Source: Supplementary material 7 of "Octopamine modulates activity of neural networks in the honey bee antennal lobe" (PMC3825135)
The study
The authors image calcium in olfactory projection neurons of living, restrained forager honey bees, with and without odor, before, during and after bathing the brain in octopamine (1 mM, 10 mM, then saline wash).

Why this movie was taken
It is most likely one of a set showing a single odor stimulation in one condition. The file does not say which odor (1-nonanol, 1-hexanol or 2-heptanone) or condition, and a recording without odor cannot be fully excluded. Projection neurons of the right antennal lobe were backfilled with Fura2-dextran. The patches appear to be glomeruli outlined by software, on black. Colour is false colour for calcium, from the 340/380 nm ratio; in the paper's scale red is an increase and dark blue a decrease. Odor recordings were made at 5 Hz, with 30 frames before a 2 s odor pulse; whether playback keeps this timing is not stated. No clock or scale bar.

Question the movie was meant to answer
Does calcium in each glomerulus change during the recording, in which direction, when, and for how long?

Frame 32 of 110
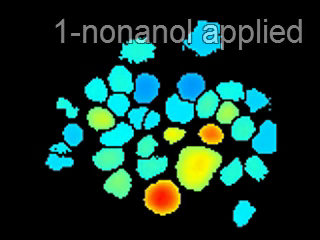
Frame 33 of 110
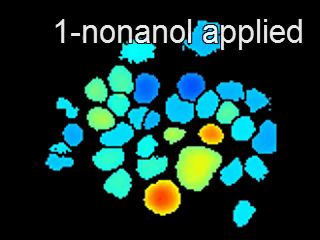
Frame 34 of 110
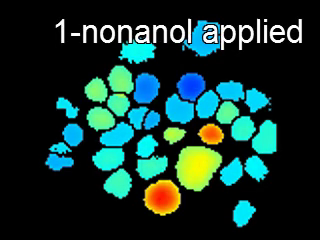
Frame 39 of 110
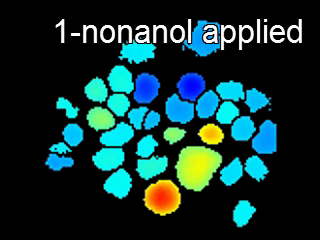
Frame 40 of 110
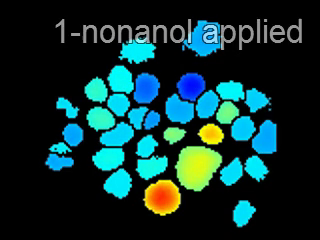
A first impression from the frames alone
The largest glomerulus settles on a nearly flat raised level and never returns to rest. Seen: the largest glomerulus jumps with 1-nonanol, eases slightly until about frame 56-62, then stays almost flat to frame 109. The large round glomerulus started higher, crosses below it around frame 70 and reaches its neighbours' level. Established: one clearance process should keep lowering calcium toward rest and should not stop at an intermediate level. Inference: projection neurons there may enter a self-sustained or receptor-driven persistent state, a possible odor trace. A step in the ratio baseline caused by movement, or scatter from uneven dye, could look the same.

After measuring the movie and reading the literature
One glomerulus stays raised after the nonanol pulse
After a 2 s pulse of 1-nonanol, calcium in the bee's largest odor-processing unit stays well above rest, sinking only slowly, until this recording ends 14 s later, while the strongest unit falls back; the paper already plots what is evidently this same recording.

The cause cannot be tested with the supplied files: there are no separate 340 and 380 nm signals, air-only trials or spike recordings. What can be tested is the shape.

When this bee smells 1-nonanol, a few glomeruli respond strongly. The round one, A33, rises most and falls back. The largest, A17, rises less but stays up. Decoded from colour, A17 is +75 index units during the odor and still +40 in the last 19 frames (resting SD 2), while A33 goes from +138 to +15; all 29 patches outside the three strong responders lie at or below +7. The traces cross at frame 69. The description is right, except that the level is not flat: it sinks about 1 unit per second, also after subtracting the other patches. A slow return to rest and a permanent plateau fit equally well, so 'never returns' is undecided in a movie ending 14 s after the odor.

Five other movies, apparently of the same animal, were checked. A17 keeps a tail in 3 of 3 other nonanol movies and in 0 of 2 movies with other odors. The tail sinks clearly in the 10 mM octopamine and wash movies but not measurably in the 1 mM movie, whose end is spoiled by a broad rise. The crossing pattern is narrower: A17 ends above A33 only before treatment and after wash, 2 of 4 nonanol movies. With octopamine A33 also keeps a long tail, so persistence is not unique to A17.

My reading is an odor-dependent slow decay, probably sustained by input that outlasts the pulse, such as lingering odor or prolonged receptor firing. That is inference. A fixed slow clearance in A17 does not fit, because only 7 % of its hexanol response remains, against 41-87 % for nonanol. A self-sustained state is not needed but not excluded. The dilution series gives mixed support for lingering odor.

The decisive point is that the paper already shows it. Figure 1d plots A33, A17 and A29 from -6 to 16 s: A33 falls, crosses A17 at about 7 s and reaches rest while A17 stays near half its peak. Points read from it match the movie at r = 0.985, so it is evidently the same trial. The text names slow and fast decays, citing this figure, and supplement S1a shows a similar long row. Prolonged projection-neuron responses are also a named class in later bee work (PMC11377060), and in flies such after-signals in projection neurons did not identify the past odor (PMC5960692). The finding is real but already in print.

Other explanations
1) Self-sustained PN state or odor trace, about 15 %. For: flat in the 1 mM OA movie; a constant fits the pre tail as well; odor-dependent. Against: decline in 3 of 4 nonanol movies, steady fall in wash; no spiking test possible. 2) Movement or focus step in the ratio, about 10 %. For: the 1 mM movie has a broad late rise that may be movement. Against: tail follows the odor in 4 of 4 nonanol movies, 0 of 2 others; the 29 other ROIs do not step up; authors corrected movement. The deciding 340/380 test cannot be run. 3) Clearance or dye property of A17 alone, about 7 %. Against: hexanol fraction 0.07. Clearance that slows only after a large load is not excluded, since movies are scaled separately. 4) Scatter from neighbours, about 3 %. Against: in frames 91-109 A33 +15, oval +5, ROI 32 +6, all below A17 +40.

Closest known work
PMC3825135 (source, opened): nearest; same recording plotted, slow v fast decay stated; differs only in not describing a plateau. PMC11377060 (opened by passages), honey bee PNs: prolonged excitation after odor offset is a response class (group 6), and almost 50 % of PN responses outlast the odor or change direction after it; no nonanol passage was returned. PMC5960692 (opened by passages), Drosophila: prolonged odor-specific calcium in ORN axons and PN dendrites, but not predictive of past odor identity, which weakens the odor-trace reading. PMC6622586 (bee trace conditioning) could not be opened. What is left as new: only the numbers on the tail across the four nonanol movies of one animal.

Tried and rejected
Against my own reading: 1 mM OA tail shows no significant decline (-0.16 +- 0.31); A33 also keeps long tails in 1 mM and 10 mM OA (fractions 0.74, 0.46), so a long tail is not unique to A17; in wash ROI 32 keeps a larger fraction (0.63) than A17 (0.41), 8 of 32 ROIs exceed 3 SD; wash fall is closer to linear than exponential (AIC 142 v 173 with a free, negative end level), so my first 'tau about 11 s' is only descriptive; A17 residue after hexanol rises slightly (+0.61 +- 0.15). Rejected: duplicated frames, neighbour scatter, general upward drift, absolute sizes across movies, within-patch pattern, and a check window means for frames 80-110 (include the black frame). Folders other8, other9 not used.

